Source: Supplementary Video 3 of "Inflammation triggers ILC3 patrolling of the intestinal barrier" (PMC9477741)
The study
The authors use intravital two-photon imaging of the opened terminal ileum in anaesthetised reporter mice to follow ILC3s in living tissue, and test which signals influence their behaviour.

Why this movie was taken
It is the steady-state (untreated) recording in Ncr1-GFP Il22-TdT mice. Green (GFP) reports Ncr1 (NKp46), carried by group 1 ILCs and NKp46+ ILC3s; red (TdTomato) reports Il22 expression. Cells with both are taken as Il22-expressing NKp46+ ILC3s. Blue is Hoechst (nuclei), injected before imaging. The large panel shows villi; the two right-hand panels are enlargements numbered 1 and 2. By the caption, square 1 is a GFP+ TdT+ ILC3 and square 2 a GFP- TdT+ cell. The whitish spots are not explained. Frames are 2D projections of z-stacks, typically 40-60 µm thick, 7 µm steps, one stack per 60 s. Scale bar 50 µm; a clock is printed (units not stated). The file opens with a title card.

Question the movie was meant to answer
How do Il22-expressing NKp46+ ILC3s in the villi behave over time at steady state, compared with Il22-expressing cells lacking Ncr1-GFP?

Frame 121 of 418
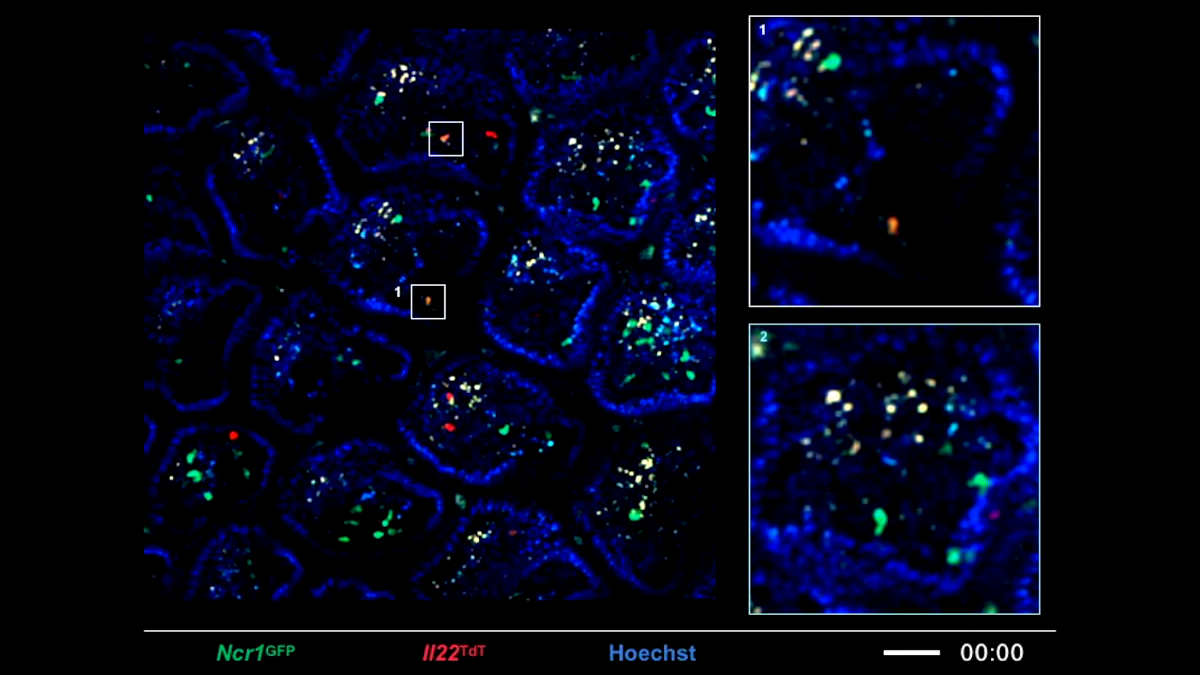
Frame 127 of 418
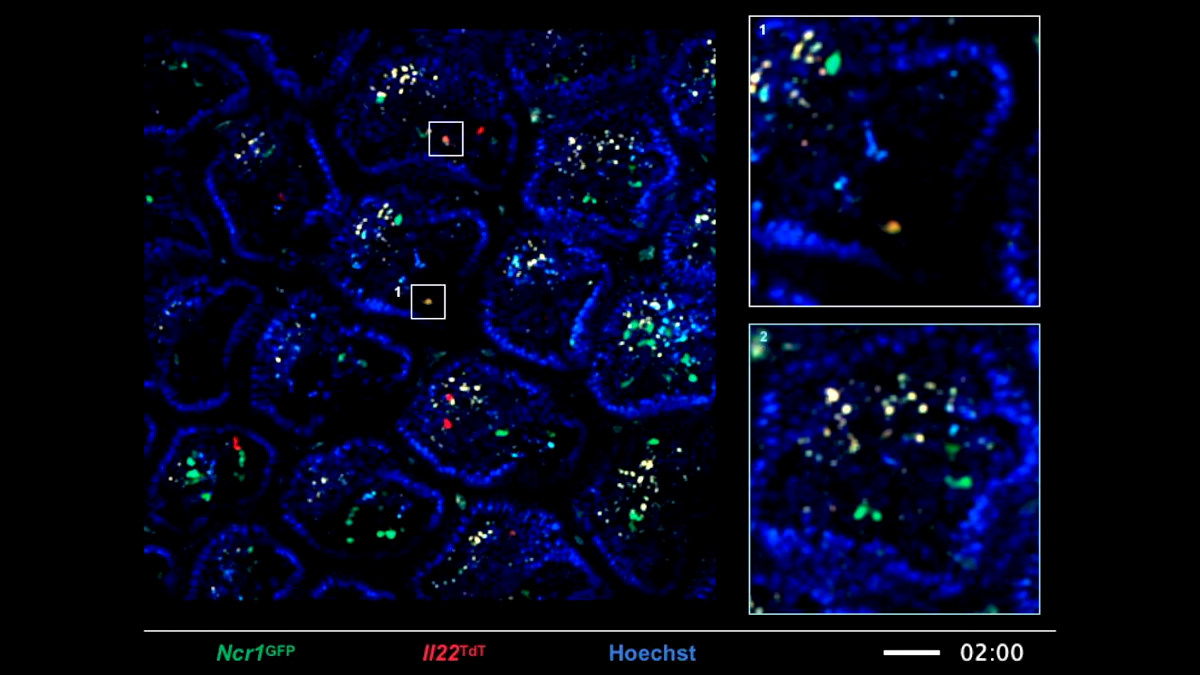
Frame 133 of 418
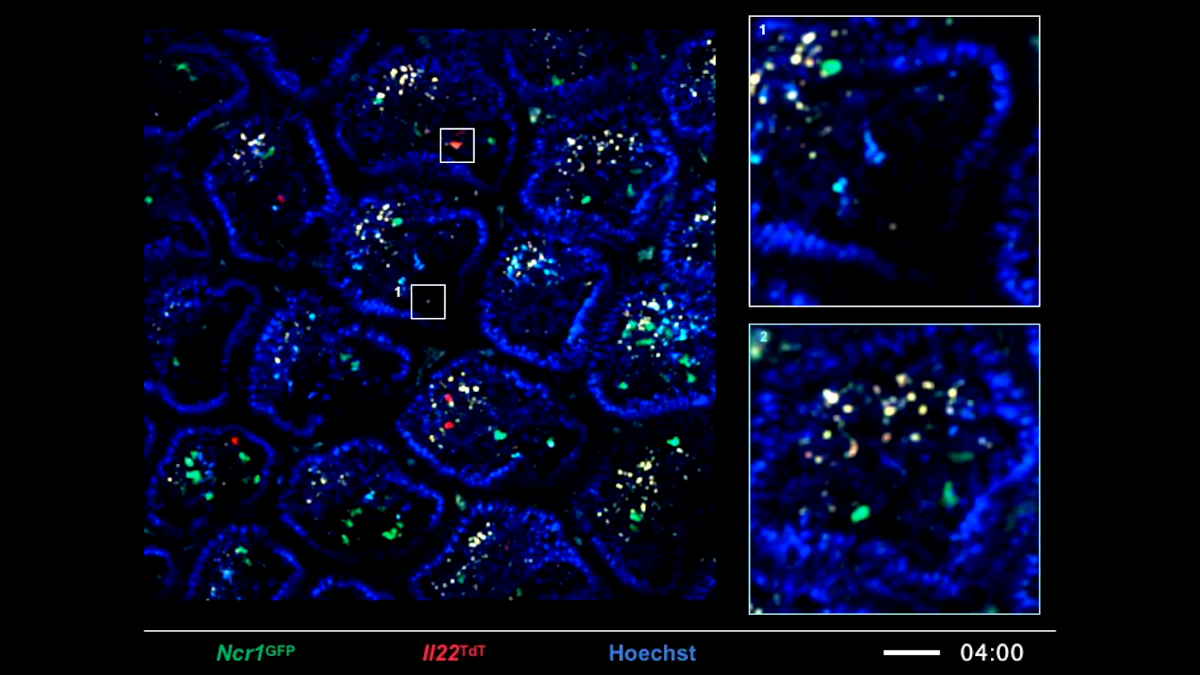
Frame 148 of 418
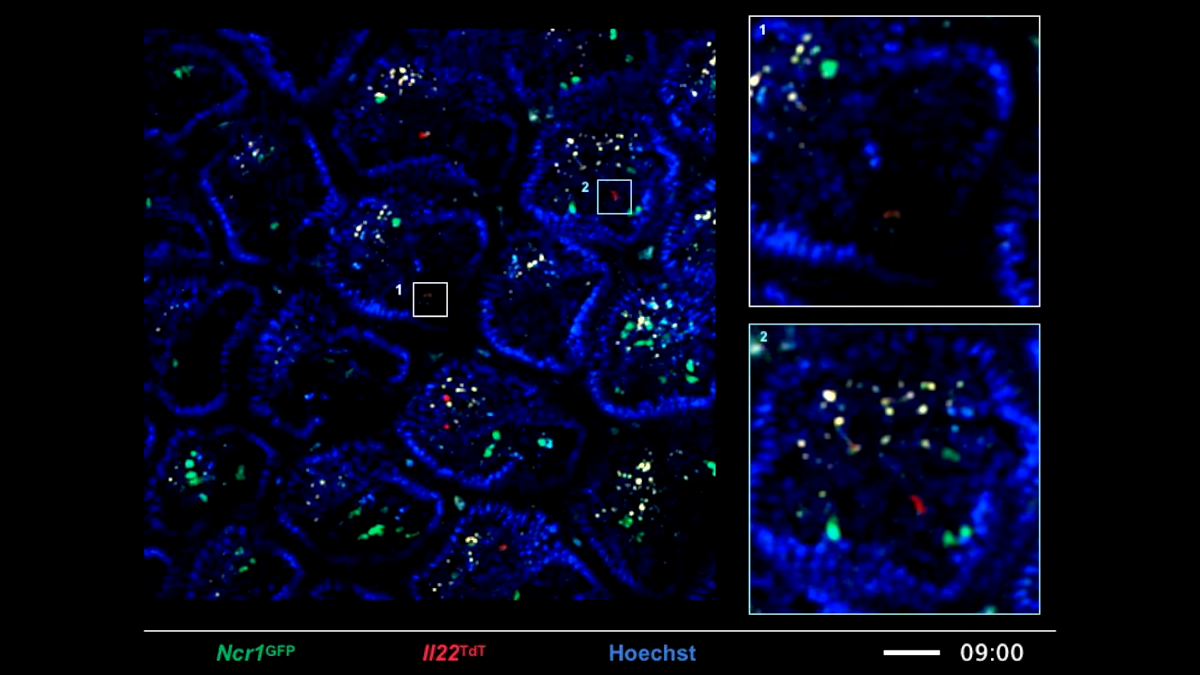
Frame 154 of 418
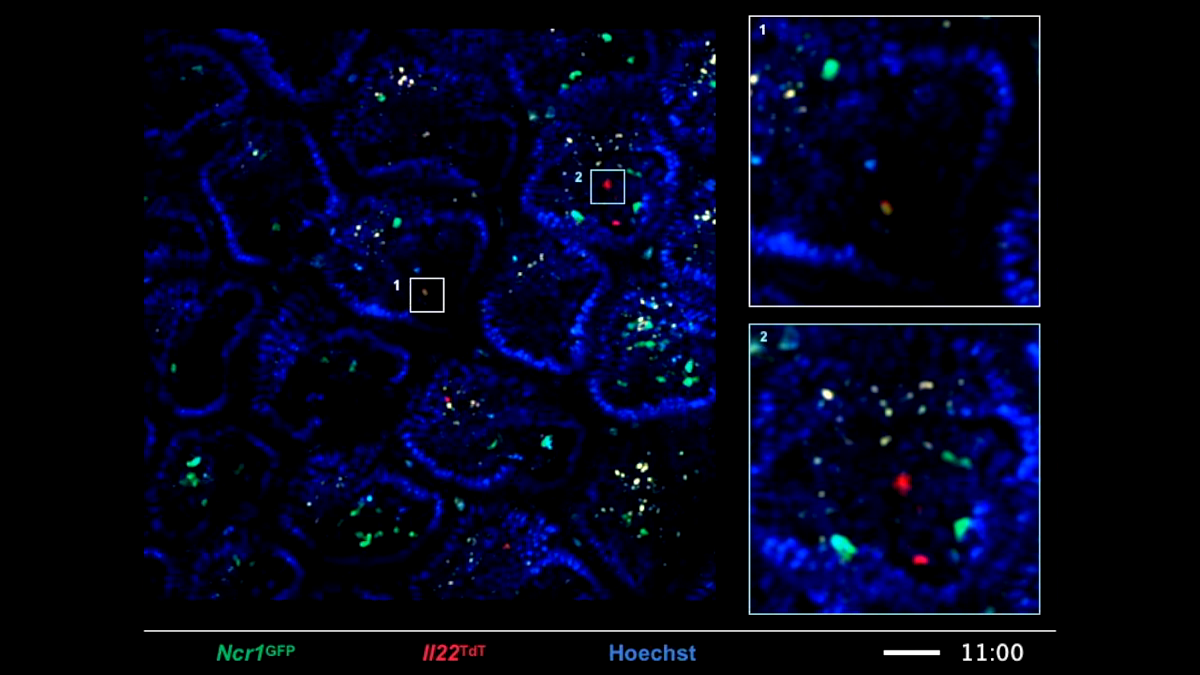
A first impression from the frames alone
A TdTomato-only cell stays fixed beside one whitish spot for the whole recording while its partner starts creeping late. Seen: one TdTomato-only cell stays within about 2 µm of its place relative to its whitish neighbour from 00:00 to 49:00. Its partner holds for about 30 minutes, then moves some 25 µm, if tracked correctly through a faint period. Inference: an Il22-expressing cell without visible Ncr1-GFP can be more stationary than the featured ILC3, perhaps held by a phagocyte. The partner's late release suggests that residence can end abruptly. Neither cell's lineage is known.

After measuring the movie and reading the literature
One red-only gut immune cell never moves
In one mouse gut recording, one cell that has switched on the Il22 gene stayed put for 49 minutes beside a bright background spot while a similar cell nearby slowly moved off; the paper already plots fully stationary cells of this class, and nothing tested shows that the spot holds the cell.

What causes this cell to stay cannot be tested here: there is no phagocyte or T-cell marker, no raw channel and no depletion. What can be tested is whether it stays, and it does. Of 7 red-only tracks in the steady-state movie (about 6 objects), 1 holds its place throughout. It was found in 50 of 50 time points (frames 270-418 are a replay). Its position relative to the whitish spot beside it varied by 1.2 um rms and at most 2.3 um, and no raw step reached the paper's 3 um/min arrest limit. The same tracking finds four other red tracks moving at 3.4-5.4 um/min. The boxed ILC3, faint and followed for 30 minutes, wandered more.

The partner's story is softer. It is unseen in 9 of 50 time points, mostly minutes 10-20, with two displaced sightings, so a 30-minute hold is not established. It then drifts about 23 um over some ten minutes and turns back slightly. Three quarters of those steps are below the arrest limit, so this is slow movement, not sudden release.

Is the fixed cell held by a phagocyte? Nothing shows it, and nothing rules it out. It is as steady relative to 2 of 6 other spots as to its neighbour, but less steady relative to the other 4, whose tracks are poorer. A random point in this cluster has about a one in four chance of lying so close to a spot. Its intensity covaries most with its neighbour (0.71), though one other spot nearly matches (0.70), so red material within the whitish object remains possible. The paper records a 'background' channel; the spots are probably autofluorescence, of unknown cell type.

In the flagellin movie 1 of 16 tracks is similarly arrested beside a whitish object, but that pair is not rigidly coupled. Pooled red tracks nearer whitish spots are more arrested, yet this fails in the flagellin movie once tracks closer than 4 um are excluded, and tracks are not independent.

The paper already contains the main point. Fig. 2b plots 95 red-only cells: faster on average than ILC3s, with several at 100% arrest. By flow most are CD3-negative and CD127-positive, so an arrested ILC3 without visible GFP is a simple reading, by inference. Dwelling beside spots is absent from what I read, and searches found no match. This is one true but ordinary case of a plotted spread.

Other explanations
1) Held by a phagocyte (about 12%). For: adjacent throughout; one Video 4 counterpart; distance-arrest trend. Against: equally fixed to 2 of 6 other spots; Video 4 pair not rigidly coupled; the trend is non-significant in Video 4 once tracks under 4 um are dropped (p 0.09-0.28). Untested: whether the spots are phagocytes.
2) Red signal is part of the whitish object: engulfed TdT or autofluorescence (about 15%). For: rigid pairing, roundness, highest covariance with the adjacent spot (0.71), and more green and blue signal than the partner, which could also be spill from the neighbour. Against: red-only colour unlike the spots, and one other spot covaries almost as much (0.70), as shared focus or display scaling would give. Not excluded without raw channels.
3) Dead or photodamaged cell (about 5%): dimming and shrinking late would fit; not testable.
4) Partner identity swap: possible in t10-20; the move after t21 is tracked in all but t45.

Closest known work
Nearest, opened: PMC9477741 (source; passages and two figures). Same: GFP-TdT+ villus cells, several fully arrested. Left as new: only that one such cell sat 5 um from a whitish spot for 49 min, and that a neighbour moved late; both anecdotal. PMC8415880 (opened, one passage returned): live imaging of IL-13 reporter ILC2s; a different cell, and the passage has nothing on dwelling beside bright objects. PMC7067862 (not opened, search summary only): CX3CR1+ macrophages line lamina propria vessels, so nearness to a phagocyte would be common. Eight-odd searches returned no report of Il22-expressing cells tethered to autofluorescent phagocytes; only the open-access titles and abstracts were searchable.

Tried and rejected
Replay: second half excluded. Drift: explains much, not all, of the raw 10 um (4.4 um left after registration). Abrupt release of the partner: not supported, as the move is gradual and partly reversed. A tether to this one spot: neither shown nor excluded; 2 of 6 other spots are as good a reference, 4 of 6 are worse. Rigid coupling in the Video 4 pair: not found. First attempt to track the boxed ILC3 in the main panel failed; the 2x inset was used.

